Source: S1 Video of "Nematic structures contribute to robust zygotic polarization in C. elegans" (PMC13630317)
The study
The authors build a three-dimensional mechanical model of the one-cell C. elegans embryo during polarization, the period when its anterior-posterior axis is set up. They represent the contractile actomyosin layer under the membrane explicitly, and compare the simulations with live imaging of real embryos.

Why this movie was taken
It is a reference view of the real cortex in an unperturbed embryo, used for the first figure. The strain (RJ012) carries Lifeact::mKate2 (red, labels F-actin, including filament bundles) and NMY-2::GFP (green, non-muscle myosin II; its clusters are called foci). Single panel, one embryo, viewed at the cortical surface, with its long axis lying obliquely in the frame. The embryo was mounted in M9 buffer, compressed to 20 µm with microspheres, and imaged on a Zeiss LSM 880 confocal with a 63x/1.4 oil objective. No clock or scale bar is printed; the frame interval is not stated.

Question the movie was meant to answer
How are F-actin and myosin organised at the surface of the zygote, and does their arrangement or distribution change during polarization?

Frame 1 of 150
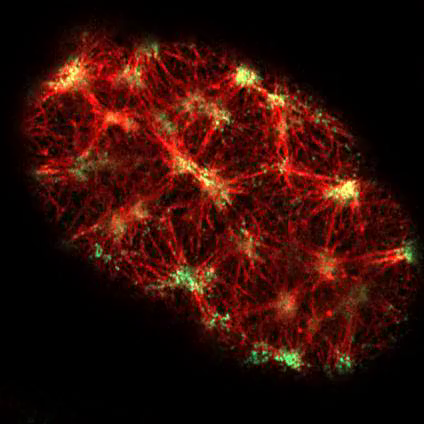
The one-cell C. elegans embryo is enclosed by a thin contractile cortex, in which non-muscle myosin II (NMY-2) pulls on a crosslinked F-actin mesh just under the membrane. Earlier work shows that RhoA pulses drive both actin assembly and myosin recruitment, so contractile foci form, draw in the surrounding mesh and dissolve within tens of seconds. At symmetry breaking, a cue from the sperm centrosome lowers contractility at the future posterior, and the more contractile anterior pulls cortex toward itself, helping carry anterior PAR proteins with it. The movie asks how the two proteins are organised during this process and whether they redistribute.

Here the cortex is contractile over its whole visible surface: NMY-2 foci occupy both ends and the middle, with no clearly cleared pole. The zygote is therefore probably before, or only just at, symmetry breaking, and I cannot yet tell anterior from posterior. F-actin bundles radiate from the foci and bridge neighbours, as expected if myosin gathers and aligns filaments under tension; a finer mesh fills the gaps. Foci differ in their myosin-to-actin ratio, perhaps because they are at different stages of their pulses, although cortical curvature could affect those at the margin.

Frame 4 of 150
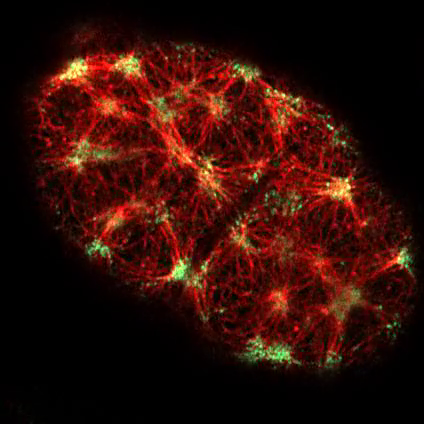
The cortex is pulsing and, at the same time, sliding as one sheet. Its whole visible surface shifts toward one end by a little under 2% of the embryo's length while the outline stays put, so some directional pull, or a slow turning of the sheet, is already acting. Within the sheet, foci assemble and disassemble. Near the end toward which it moves, a marginal focus gains NMY-2, while a strong focus along the nearby flank fades. In the middle, the elongated focus separates into two; one part then loses myosin but leaves a thick F-actin bundle leading to another myosin cluster. Actin bundles therefore can outlast the local myosin, so some of the varied myosin-to-actin ratios probably do reflect pulse stage. Fresh small NMY-2 clusters also appear near mid-cell, in what was mostly fine mesh, probably the start of a new pulse.

Beside them, a dark band opens across the embryo, roughly perpendicular to its long axis. The surface is probably folding inward there, out of the focal plane, as neighbouring regions contract; local actin thinning is an alternative. This looks like a cortical ruffle. Myosin persists on both sides, so polarity is not yet evident in how much of it each half holds.

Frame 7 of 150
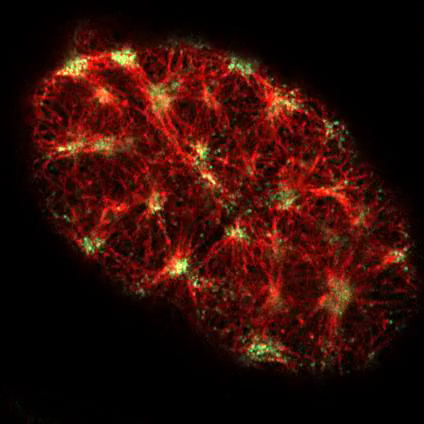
The cortex keeps turning over its foci while the whole sheet goes on sliding toward the same end, by about another 2% of the embryo's length, with the outline still. Both halves of a pulse are now visible on this moving sheet. On the assembly side, the scattered NMY-2 clusters near mid-cell draw together into one compact focus, confirming the new pulse suspected earlier. A second loose group, toward one flank, condenses the same way and gains F-actin as its neighbouring actin-rich arc thins. On the disassembly side, the bright focus near the opposite flank loses most of its myosin but leaves a branched F-actin bundle, so actin again outlasts myosin. In other work, delayed RhoA inhibition ends each pulse, which probably happens here too.

The thick bundle in the middle loosens into thinner parallel strands, perhaps as tension or crosslinking falls. The transverse dark band keeps its position but narrows as mesh fills part of it, so the ruffle is shallower, unless a slight change of focal plane hides its depth. Myosin persists toward both ends: foci are being replaced locally, without polarized clearing, even though the sheet carrying them has a direction.

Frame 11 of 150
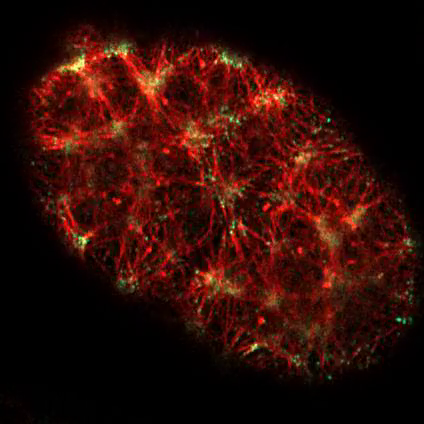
The cortex replaces spent foci with new ones close by, so contraction moves around the surface without stopping, while the sheet still slides toward the same end, now faster in that half than in the other. On one flank, a strong focus loses its NMY-2 while scattered clusters beside it gather into a new focus with radiating F-actin. The refractory cortex left by a pulse may favour firing next door, though random initiation could look the same. At mid-cell, loose clusters draw into a diffuse focus, and an actin aster becomes clear around it only after the myosin has begun to gather, as expected if contraction pulls filaments inward and aligns them. The neighbouring compact focus breaks into small clusters strung along actin bundles.

Near the end the sheet is leaving, the largest focus dissolves, leaving a small actin-rich remnant. Elsewhere the spent aster largely disperses too, so actin outlasts myosin only briefly at some sites. That end now has less myosin than the opposite one, but new foci are strengthening not far away. One-way sliding and weaker foci at the trailing end suggest that symmetry breaking may have begun, though I would not yet call this polarized clearing.

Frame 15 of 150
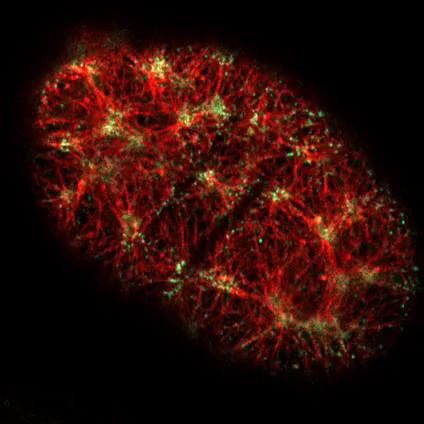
The cortex stays in its pulsatile state, with contraction handed between neighbouring sites, and the one-way sliding of the sheet slows to roughly 60% of its earlier rate without stopping. Near mid-cell, loose NMY-2 beside the older compact focus condenses into a dense focus while F-actin bundles around it and between the two become more prominent, again consistent with myosin gathering and aligning filaments. A nearby focus peaks and then begins to spread as a fainter cluster forms beside it. The mid-cell aster's myosin shifts to an adjacent cluster as its original centre loosens, while a flank focus breaks into scattered small clusters.

The transverse ruffle is deep again, in exactly its earlier place and with NMY-2 foci on both sides. It returns at a small step in focus, so it had probably persisted below the plane, and the surface is probably buckling inward under opposing pulls. A fainter parallel line appears on its far side toward the end the sheet moves to, perhaps a second shallow fold.

At the opposite end, diffuse myosin gathers along an F-actin arc linking foci. Both ends therefore remain contractile: the sheet has a direction, but there is still no polarized clearing.

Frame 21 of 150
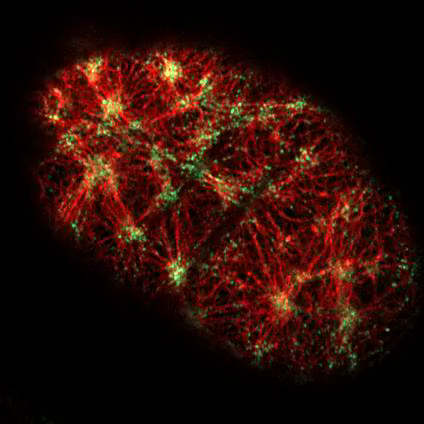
The two halves of the cortex begin to differ: foci multiply and strengthen in the half toward which the sheet is sliding, while several in the other dissolve. In the stronger half, diffuse NMY-2 condenses into a large focus, and thick F-actin bundles then fan from it toward the flank. Scattered clusters beside the transverse fold likewise tighten into a compact focus with a fan of bundles, as expected if myosin reels in and aligns filaments.

Across the fold, two foci linked by a bundle lose most of their myosin, and the myosin-rich arc nearer that end resolves into two separate asters. Myosin is therefore reorganised there, not cleared. The amount of myosin could still vary from pulse to pulse, but most of the surface in both halves keeps moving toward the richer end, so the bias and the movement probably share a polarizing cause.

Between the halves, new myosin clusters form an irregular belt with little F-actin. Some may be early pulses, but blurred ones bordering a dark gap lie along the second, parallel fold. The original fold shallows, probably as the foci pulling on it dissolve.

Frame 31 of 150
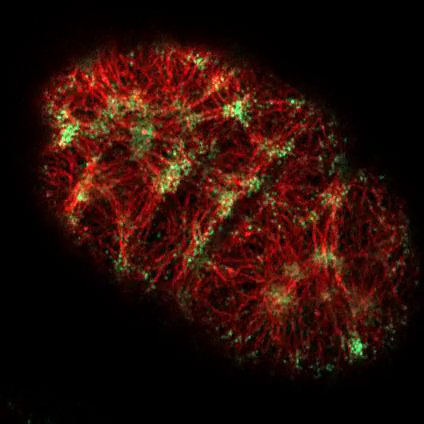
The more myosin-rich half of the cortex keeps its lead, while contraction in the other half weakens. Most of the surface in both halves meanwhile slides toward the richer end, by about 3% of the embryo's length, so this half is probably the future anterior. The irregular NMY-2 belt draws into a V, then packs into one large elongated focus that gains F-actin as it compacts. Most of that belt was therefore a forming pulse; it ends up along the anterior lip of the second fold, which deepens beside it. The large aster nearby collapses into a narrow bundle pointing toward the flank, and foci near the margin dissolve as new ones form at that end and along the opposite flank.

Myosin also lines up along one lip of the original transverse fold, which deepens and then partly shallows while the embryo outline becomes indented on one flank, consistent with real inward buckling.

Across the fold, the linked asters lose myosin and become diffuse, leaving radiating F-actin; one new focus fires near the end, which argues against complete posterior clearing.

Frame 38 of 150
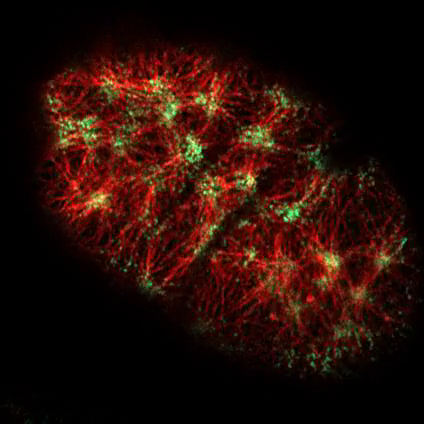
The more myosin-rich half of the cortex keeps its lead while its foci are rebuilt and carried toward that half's end. The movement is not confined to foci between the transverse fold and the indented flank: over four-fifths of the tracked surface, in both halves, moves the same way while the embryo outline stays put. This is what anterior-directed cortical flow would do, so that end is probably the anterior. One focus near the opposite flank moves the other way, so strong local contraction can override the flow.

The large elongated focus stretches and splits. Its part nearer mid-cell condenses into a dense focus, while the other disperses, leaving F-actin bundles. Diffuse NMY-2 along the flank tightens onto a thick actin cable, then gathers into separate foci. The actin-poor patch becomes clustered, then disperses, as expected of a pulse that built little actin.

Across the fold, the focus near the end scatters and a broad aster dissolves, but foci form or strengthen elsewhere, including a bright one near the fold. RhoA-driven pulsing is therefore probably still active there, so that half is not cleared.

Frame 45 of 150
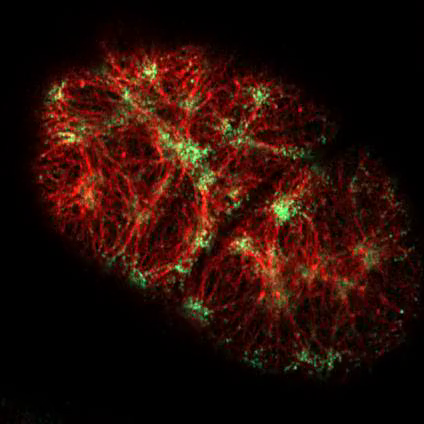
The zygote's cortex keeps flowing toward the myosin-rich end, with hardly any exceptions: in the less myosin-rich half, four or five fading asters shift together toward the transverse fold while the embryo outline stays put. Foci in the other half, including those near the indented flank, move the same way at similar speed. The visible cortex is therefore still sliding as one sheet, with little compression between the halves, so material must be arriving around the far end and leaving around the near one. Behind the moving asters, the far end keeps thin mesh and few strong NMY-2 foci, perhaps the start of posterior clearing. Myosin along the nearby margin and strengthening foci beside the fold show that this half is still contractile.

In the richer half, the dense mid-cell focus enlarges and joins its neighbours through F-actin bundles, forming a chain from near that end to the fold. Myosin spread along the fold's lip gathers into a focus at the foot of this chain. Tension probably aligns filaments between the foci, letting pulses pull over longer distances.

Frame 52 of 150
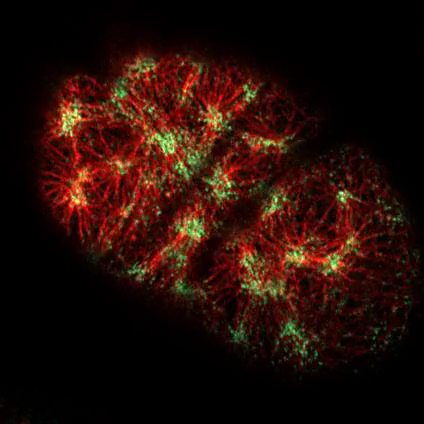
The cortex now flows unevenly toward the myosin-rich end, which is probably the future anterior. Every aster I can follow in the less contractile half moves toward the fold, and myosin along its flank joins in, while the far end of the embryo stays in place. The far end's cortex moves at about 0.7% of the embryo's length per frame, but cortex beyond the fold only about 0.4-0.5%. For the first time a clear speed difference develops between the ends, so cortex must be crowding together anteriorly. The far end is left with thin mesh and scattered NMY-2 puncta, supporting posterior clearing.

Flow does not abolish pulsing: the fading asters regain myosin as they travel, and a thick F-actin bundle joins two of them. In the richer half, the dense mid-cell focus spreads and splits, while diffuse myosin near the end condenses into a focus with radiating bundles.

The second fold, which has lain parallel to the original one in the same place, darkens again as that fold widens, though a small refocus exaggerates this, and the flank near the anterior end becomes notched. The compressed surface is probably buckling; whether either fold becomes the pseudocleavage furrow is unclear.

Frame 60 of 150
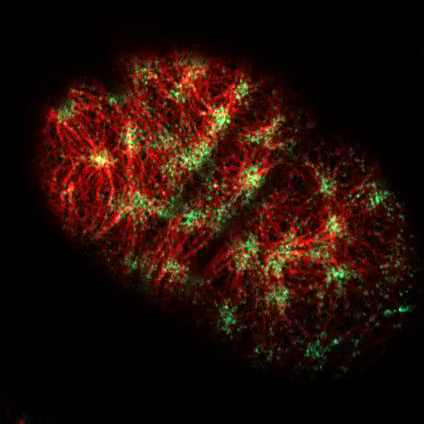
The cortex behind the original fold keeps flowing toward the probable anterior, while flow ahead of the second fold slows to less than half that speed, so the sheet is now being compressed between them. Nearly every focus I can follow across the fold shifts anteriorly, including the aster near one flank and the cluster near the other, while the embryo outline stays in place. Flow and pulsing overlap, because the two bundle-linked foci lose NMY-2 as they travel, leaving actin strands, and new foci form behind them, including one at the flank. A thin, myosin-rich streak also appears near the far end, perhaps NMY-2 lined up on a fine filament or small crease. Posterior clearing is therefore partial.

In the anterior half, a small cluster compacts into a bright aster and moves toward the tip as the larger asters beside it fade. The dense mid-cell focus scatters, and myosin instead gathers in bands along the second fold, which first shallows and then reopens. The original fold narrows into a longer, straighter crease, with a focus condensing on its anterior lip. Compressive flow probably gathers myosin at these folds, although myosin could also help form them.

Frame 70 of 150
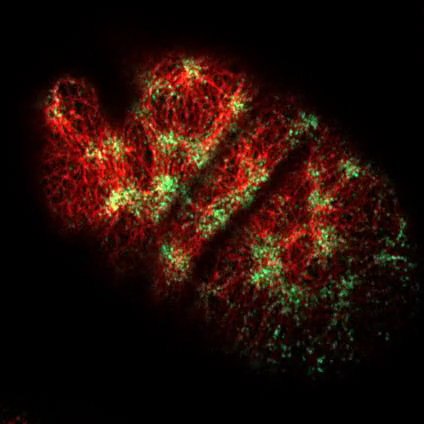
The anterior cortex nearly stalls and buckles strongly, while cortex at the far posterior still arrives at about 0.8% of the embryo's length per frame, several times faster. The notch in the anterior flank barely changes at first, then quickly deepens into a cleft and widens more slowly, leaving a finger-like lobe beside a rounded one. As it deepens, the bright aster loses its compact form and NMY-2 packs into an elongated band nearby, linked by F-actin bundles to foci at the cleft's base, then concentrates toward the band's two ends. This network probably pulls the surface inward, although anterior compression could start the buckling. Foci and curved bundles frame the rounded lobe around a myosin-poor mesh.

The original fold straightens and extends toward the opposite flank while myosin thickens along its anterior lip, making it a stronger pseudocleavage candidate. Behind it, foci still advance, merging or fading, but also drift toward one flank. The anterior half does not share this drift, which favours a shearing, perhaps chiral, flow over rotation of the whole embryo. A far-posterior cluster disperses into puncta. F-actin there drops by about a quarter while NMY-2 hardly changes, so bundles are lost before myosin.

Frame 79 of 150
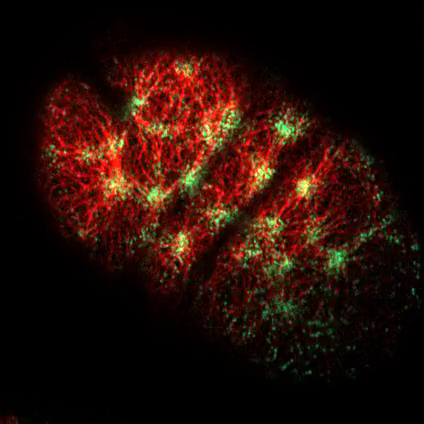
The anterior cortex partly relaxes from its strong buckling: the flank cleft narrows and the finger-like lobe broadens as mesh fills it. Meanwhile the elongated NMY-2 band at the cleft's base breaks into separate foci joined by F-actin, so loss of a continuous pull probably lets the surface spring back. The cleft thus behaves like a reversible ruffle.

The myosin lining the original fold's anterior lip also condenses into discrete foci, one bright and actin-rich, yet the fold persists, only shallowing mid-length. It therefore probably does not need a continuous myosin band, and anterior compression may sustain it. Blurred myosin strengthens in the second fold, possibly on membrane below focus.

Behind the original fold, a loose focus compacts while moving anteriorly, and F-actin bundles become prominent around it, consistent with gathering and alignment. A larger cluster also advances but scatters. Nearer the posterior, puncta gather into an actin-poor focus, so pulsing continues there; the far end keeps sparse puncta and thin mesh, with clearing still incomplete.

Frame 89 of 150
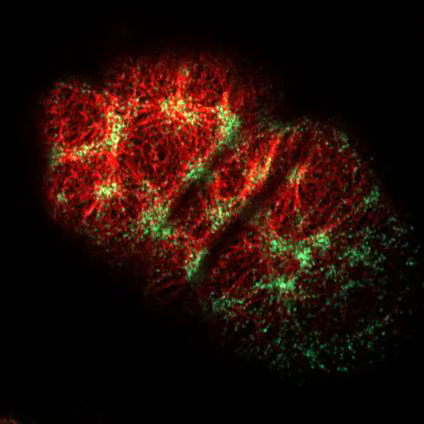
The anterior cortex reorganises from separate contractile foci into a linked network: NMY-2 and F-actin bundles join into a nearly continuous frame around a myosin-poor mesh. Tension along this frame probably aligns filaments, though myosin may also collect along shallow creases. Meanwhile the flank cleft shrinks to a shallow notch even as myosin lines up at its former base, so I earlier leaned too heavily on myosin loss to explain its relaxation.

At the original fold, the actin-rich focus stretches into a thick bundle along the anterior lip while the strong flank focus fades. Myosin gathers at the fold's opposite end, and the nearby focus at the end of the second fold also enlarges. The original fold persists through this turnover, strengthening the pseudocleavage interpretation.

Behind it, foci still shift anteriorly and toward one flank, and two link into an arc. An advancing aster loses myosin but keeps its fanned bundles. Scattered, actin-poor myosin puncta become more widespread posteriorly, so the weaker half retains myosin but builds few bundles.

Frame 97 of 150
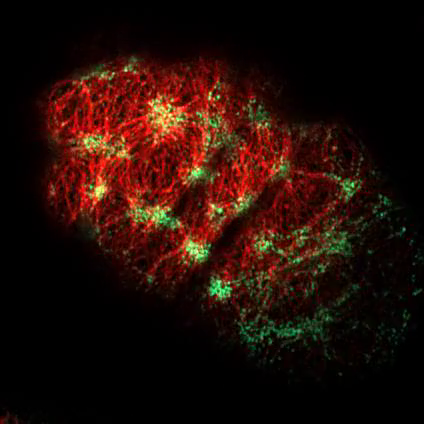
The posterior cortex is drawing its NMY-2 anteriorly and gathering it into bands around the embryo's girth. Scattered puncta near the far end collect into a loose transverse band slightly closer to the anterior and leave the tip sparser, while the linked arc ahead of them spreads into parallel, myosin-rich strands. In other work, compressive flow aligns cortical filaments circumferentially, which probably explains this pattern, although shallow creasing could contribute. Clearing is therefore advancing from the tip, but the strands keep the posterior contractile. Closer to the fold, two flank foci condense as they shift anteriorly, and the advancing aster reaches the fold's edge with its bundles still fanned.

In the anterior, the nearly continuous frame resolves into separate foci: one compacts into a large aster with radiating F-actin while a neighbouring corner cluster fades. The flank notch smooths out as myosin beside it disperses, confirming a reversible ruffle. The original fold persists despite its thick lip bundle loosening into mesh, so that bundle is not needed to hold it.

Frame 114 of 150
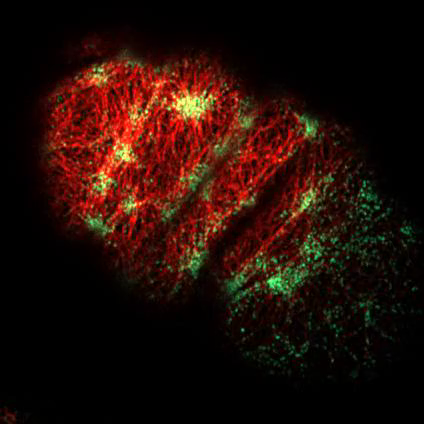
The posterior cortex keeps delivering NMY-2 toward the original fold: the loose band near the far end shortens, splits into two foci and advances to the fold's edge. The parallel strands first condense into one focus, which then stretches into a myosin-lined F-actin bundle parallel to the fold, again consistent with circumferential alignment under compression. Scattered, actin-poor puncta then reappear behind them along one flank, so clearing remains incomplete.

The original fold lengthens across most of the visible width and indents one flank, even as foci on its anterior lip fade. This makes it the best pseudocleavage candidate. The second fold straightens into a parallel groove lined with blurred myosin, while the anterior outline smooths, so buckling is becoming organised around the girth.

Anterior pulsing continues: the large aster stretches and fades, leaving actin bundles, as a loose cluster nearby compacts into a bright aster with radiating F-actin. One anterior focus drifts away from the tip, so anterior motion is probably dominated by local pulls.

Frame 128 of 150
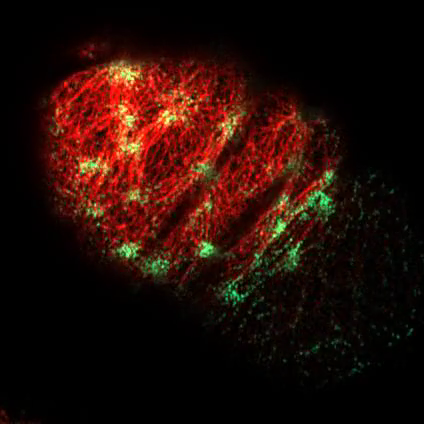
The posterior cortex now clears much more decisively as anterior-directed flow carries its NMY-2 toward the original fold. Movement is slow at first, then quickens: an actin-poor focus that gathers mid-posterior is swept forward, and the flank cluster advances with it. Behind them, only sparse puncta and thin mesh remain, answering the earlier uncertainty about clearing. Lower posterior contractility would let the anterior pull this material away, though local myosin loss may contribute.

Arriving myosin collects behind the fold along parallel F-actin strands running around the girth, as expected if compression aligns filaments there. A flank now indents at the edge of this belt while the original fold shortens; I may have favoured that fold too strongly, since the pseudocleavage furrow could instead form at this boundary.

The second fold deepens in segments either side of a myosin focus. Further anterior, the bright aster disperses while neighbouring foci brighten and fade, and another condenses at the flank, so pulsing continues.

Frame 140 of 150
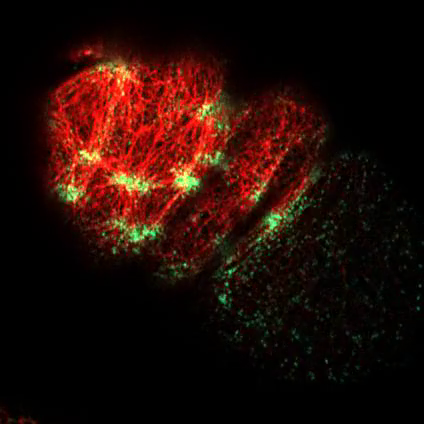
The posterior cortex completes its most decisive clearing so far, as flow sweeps the belt of NMY-2 against the original fold. The flank cluster first spreads, then advances with neighbouring foci and compacts into a narrow band along the fold's posterior lip. Behind it, the cortex keeps only scattered puncta and sparse F-actin, with no strong foci; such small myosin clusters probably cannot build the bundles needed to resist the anterior pull.

The original fold now coincides with the contractile boundary, and both flanks indent there. I was therefore wrong to set the two against each other: this fold is again the best pseudocleavage candidate.

Flow continues into the anterior. A weak focus between the folds moves to the second fold's anterior lip, brightening into an aster on the way, while the cortex it leaves loses foci. Further anterior, old asters disperse and another focus strengthens, then stretches toward the newcomer along F-actin, so pulses still rebuild the network. The flank beside the second fold becomes notched again, probably as compression buckles it inward.

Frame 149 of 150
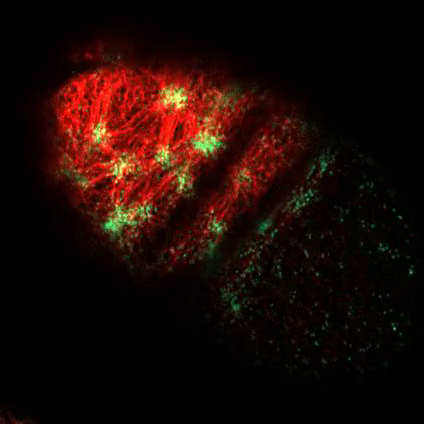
The zygote ends the movie strongly polarized: foci and F-actin bundles are concentrated in the anterior, with mostly sparse NMY-2 puncta behind the original fold. The myosin band on this fold's posterior lip loosens quickly into puncta, then partly regathers as a patchy belt with little F-actin. The fold nevertheless persists and widens, again suggesting that anterior compression sustains it without a continuous local band. A focus also appears on its anterior lip, perhaps as cortex emerges from the fold.

The second fold joins into a continuous groove as the adjacent flank notch smooths, so both folds are now prominent. The original one marks the edge of the contractile anterior; in other zygotes the pseudocleavage furrow forms in that transition zone, without a local myosin peak (PMC5117871). It therefore remains the better candidate, though neither fold is seen to complete.

Anterior pulses continue: a focus beside the notch spreads toward the tip and condenses with F-actin, and thick bundles become clear between it and a strengthening neighbour. Other foci split or scatter. Polarization has therefore redistributed contractility without stopping local turnover.

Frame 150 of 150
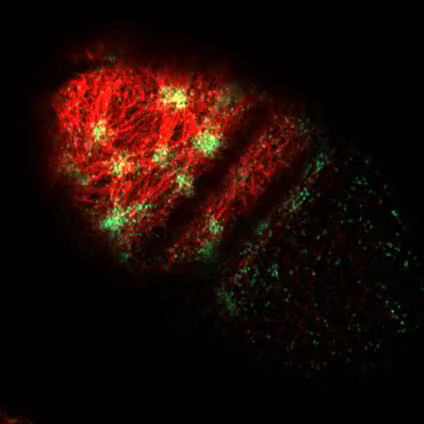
The zygote's polarized contractile pattern holds over this single frame step. Nearly all anterior NMY-2 foci stay in place with the same F-actin bundles between them, and both folds remain open. The focus on the second fold's anterior lip looks slightly rounder and the weak one between the folds fainter, but one step cannot separate pulsing from frame-to-frame variation.

Posterior puncta are harder to match individually, although their overall sparseness is unchanged. Small myosin clusters there probably move or turn over quickly, whereas larger anterior foci persist because many motors share a crosslinked actin network.

Across the movie, foci that once occupied both halves became concentrated anteriorly with the bundled actin. Directional movement of foci supports cortical flow as a major cause, with local posterior loss probably contributing. The movie does not show the polarity cue or PAR proteins, and which fold becomes the pseudocleavage furrow remains unresolved.

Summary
The zygote's cortex is a thin F-actin mesh that NMY-2 contracts in local pulses: myosin gathers into foci, bundles become prominent around them, and the foci disperse, sometimes leaving actin behind. No clock is given, so times are frame numbers. At frame 1, foci linked by bundles occupied both halves. From the first frames the whole visible sheet slid toward one end, the probable anterior, while the outline stayed in place. Both halves moved at similar speed until about frame 45, and that half became richer in foci by frames 21-31. After frame 45 the anterior slowed and, by frames 60-70, nearly stalled, while far-posterior cortex still arrived at about 0.7-0.8% of embryo length per frame, so the anterior was compressed. Two transverse folds kept almost fixed positions, and an anterior flank cleft opened by frame 70 and had smoothed by frame 97. Posterior myosin gathered into bands around the girth (frame 97) and was swept to the original fold (frames 114-140), fastest after about frame 118, leaving puncta. At frame 150, foci and dense bundles were concentrated anteriorly, where pulsing had continued. Lower posterior contractility probably let the anterior pull cortex toward itself.

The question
The movie answers clearly for organisation and overall redistribution. F-actin forms a mesh with bundles that radiate from NMY-2 foci and link them (frames 1 and 21). Both proteins begin in both halves and end anteriorly enriched, but not together. Far-posterior F-actin fell by about two thirds between frames 45 and 97 while NMY-2 there barely changed; its myosin fell only around frames 120-130. The anterior-to-posterior intensity ratio of the halves rose from about 1.1 for both to about 4 for F-actin and 3 for NMY-2. Arrangement also changes, from widespread asters to dense anterior bundles, folds and girth-wise bands.

It answers the cause only partly. Directional movement from the first frames, with posterior cortex converging on a slower anterior later, supports cortical flow, but local disassembly could contribute. Polarity cue, RhoA and PAR proteins are not labelled.

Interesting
1. Posterior NMY-2 puncta persist with little bundled F-actin, and the F-actin goes first (frames 45-120). Flow alone should carry both away, so posterior actin assembly or bundling is probably reduced early. The observation is firm, the cause uncertain. Single-molecule imaging of actin and myosin lifetimes, with formin or RhoA perturbation, could separate these.

2. Two parallel folds form, the second already faintly visible by frames 13-17, and the original one persists although its myosin and bundles come and go. It ends at the contractile boundary. In other zygotes pseudocleavage occurs in that transition zone without a local myosin peak (PMC5117871), and in the paper's membrane movie the ruffle bordering the smooth posterior outlasts the others. Anterior compression may sustain it. I am moderately confident, since focus steps change how deep the folds look. Volumetric imaging with local laser cutting, plus uncompressed embryos, would test this.

3. Behind the original fold, cortex drifted toward one flank while advancing (frames 45-89 and again after 105), and the anterior largely did not, which argues against rotation of the whole embryo. Known chiral flow turns the posterior counterclockwise seen from the posterior pole (PMC4269833); as displayed, this drift is the opposite, so either the image is mirrored or the drift has another cause. It also reversed briefly around frames 89-97. Confidence in chirality is low; tracking across embryos with known orientation would decide.

